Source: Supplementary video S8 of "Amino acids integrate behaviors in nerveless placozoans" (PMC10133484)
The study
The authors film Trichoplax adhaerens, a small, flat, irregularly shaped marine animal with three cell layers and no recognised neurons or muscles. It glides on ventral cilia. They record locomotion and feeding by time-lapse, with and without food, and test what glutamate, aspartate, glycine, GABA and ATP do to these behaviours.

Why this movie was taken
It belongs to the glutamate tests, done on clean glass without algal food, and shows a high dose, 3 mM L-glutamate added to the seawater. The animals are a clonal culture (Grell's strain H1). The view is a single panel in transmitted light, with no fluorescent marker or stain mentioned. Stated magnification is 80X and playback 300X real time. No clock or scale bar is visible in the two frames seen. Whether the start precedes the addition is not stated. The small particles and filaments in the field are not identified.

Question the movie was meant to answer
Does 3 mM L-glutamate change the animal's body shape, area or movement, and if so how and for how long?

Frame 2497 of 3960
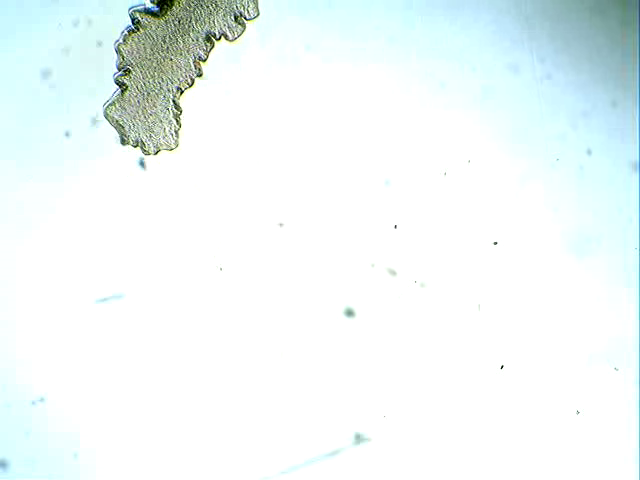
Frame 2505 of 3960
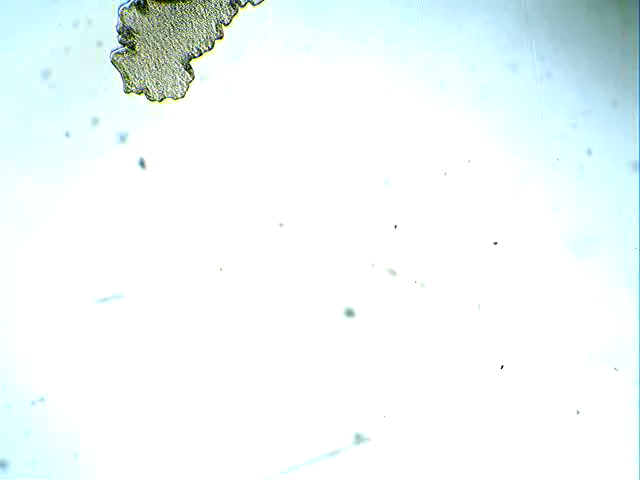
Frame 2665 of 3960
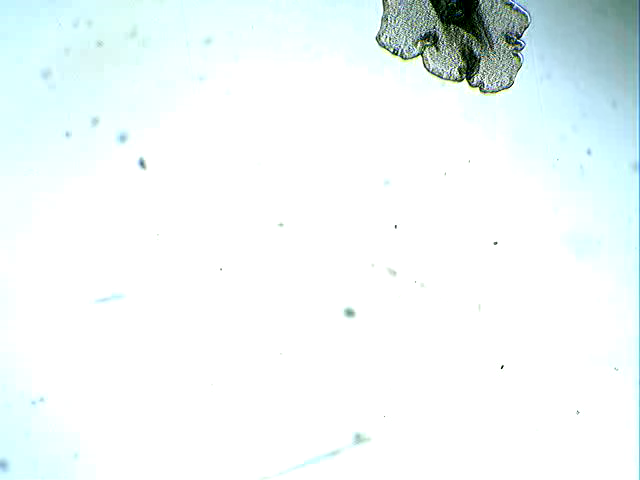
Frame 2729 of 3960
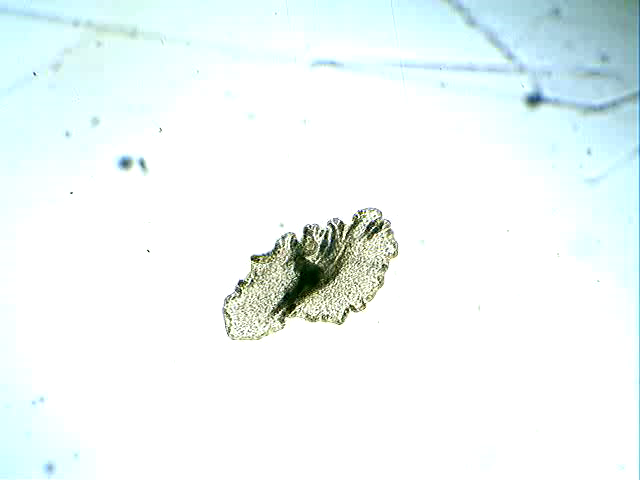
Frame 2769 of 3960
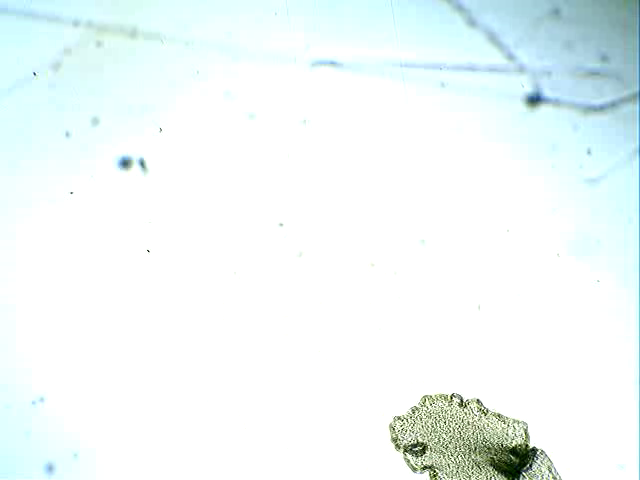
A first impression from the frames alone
Delayed two-step crumpling that reverses once, then persists. The summary reports a collapse to less than a third of peak area, partial reopening with gliding, then a second crumpling lasting about 2.5 hours in an animal that still moves. The hours of delay and the one reversal do not fit a simple fast contractile response or immediate death. Inference: candidates are slow receptor-linked contraction, loss of adhesion of the lower epithelium, metabolic or osmotic stress (including evaporation and light load), or general decline. The starting animal was similarly crumpled without glutamate, so crumpling may be a generic stress posture.

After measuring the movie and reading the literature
Animal in high glutamate finally folds into lump
One nerveless animal filmed in 3 mM glutamate lay flat for most of the film, folded up, reopened once and then stayed a slowly writhing lump, an end state the authors already describe in a sentence.

No supplied movie can test cause: there is no matched untreated, washout or D-glutamate film, and only one animal. Within that limit, the late collapse is real. Its outline falls to a quarter of peak area at frame 2899, recovers to 69% by frame 2990, then from about frame 3050 stays at a median of 35% to the end. The dark overlapped part rises from about 2-5% in the flat phase to about half of the body. Close views show a folded sheet. The lump keeps writhing, with at least 1,581 pixels of path for 45 of net displacement.

I had said that the two-step description was wrong; a threshold test made me narrow that. At a strict threshold there are exactly two bouts. At looser ones, smaller folds appear and reopen earlier: one fully in frame (f2381-2444) and two cut by the frame edge (seen). They do not enlarge steadily. The 2.5 hour figure is not supported either. Comparing rhythm and speed with the 0.1 mM movie suggests about three seconds per frame and a lump phase near 45 minutes, though a higher dose could itself slow the animal.

The strongest evidence against a simple glutamate effect lies in the movie. The animal starts as a dark lump, then carries folded lobes before the glutamate label, as dark as the later small folds. It spreads flat only after the label. Folding is therefore not specific to glutamate, and this animal may have been in poor condition. My darkness measure also cannot tell folding from thickening: the untreated animal in the 0.1 mM movie reaches 0.59. Only the images separate them.

The paper still makes delayed glutamate toxicity the best account. It states that animals at 3 mM L-glutamate stay expanded for two to three hours, fold into lumps, stop, dissociate and die, while D-glutamate and both aspartates do no such harm in 24 hours. No images of that comparison are given. Figure 4 omits the 3 mM time course, and the movie legend's 'never contracts back' does not fit the last quarter. The movie ends before the reported arrest and dissociation.

Folding and writhing with partial detachment is known for the peptide SIFGamide. What is left as new is small: in one of one animal, a deep collapse partly reopened before the lasting one, and the lump still moved. Mechanism, whether lost adhesion, contraction or metabolic damage, is untested.

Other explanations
1. General decline, handling, evaporation or light, unrelated to glutamate: about 20% (raised from 12%). For: folding before the label at levels matching the small later folds, particles at its edge at f512, no matched control. Against: it flattened for about 1,400 frames after the label; text comparison with other amino acids; V4 animals still moving in the 12 h section, under other conditions and unable to show folds.
2. Acid or salt shift from the dose: about 6%. For: pH after addition not reported in passages read. Against: same text comparison, without images.
3. Exaggerated feeding-cycle contraction: about 7%. For: reversal. Against: by eye V7 contraction gives a smooth thick disc, not a folded sheet. My dark-fraction measure does not separate these: V7 before glutamate also reaches 0.59, so this rests on eye alone.
4. Different animal or camera artefact: about 2%. Against: near-continuous following from f2787 and matching shape across the f3081 cut.

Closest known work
PMC10133484 (opened, source): nearest. Same dose and folding into lumps. What remains is detail: partial reopening (1 of 1 animal) and movement after lumping.
PMC5612019 (opened in passages): SIFGamide causes furrows and, at higher concentrations, partial detachment with folding and writhing. Same kind of posture; different agent, no hours-long delay in passages read.
PMC12226733 (opened in passages): Trichoplax receptor GluE1alphaA is glycine-sensitive; mutants m2 and m3 respond to glutamate (EC50 1.81 and 0.61 mM). No folding in passages read.
PMC8864292 (opened in passages): aging cultures elongate and exfoliate, restored by new seawater; different in form.
PMC9545775 (opened by keyword only): nothing relevant returned.
PMC10089153, PMC4558020: abstracts only.

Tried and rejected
My earlier 'several enlarging bouts' claim: narrowed, because the count changes with threshold and edge exclusion and one later bout is smaller. Fold area in pixels: replaced, since edge truncation and corner shading contaminate it. Two early segmentations that captured the dim corner. Areas at f589-603 inflated by the caption. Earlier statement that early dark values cannot be compared: tested with a measure scaled to the animal's own tone; pre-label folding persists (rel. 0.6 median 0.18, maximum 0.39) and is visible by eye. Regular bout period: too few events.

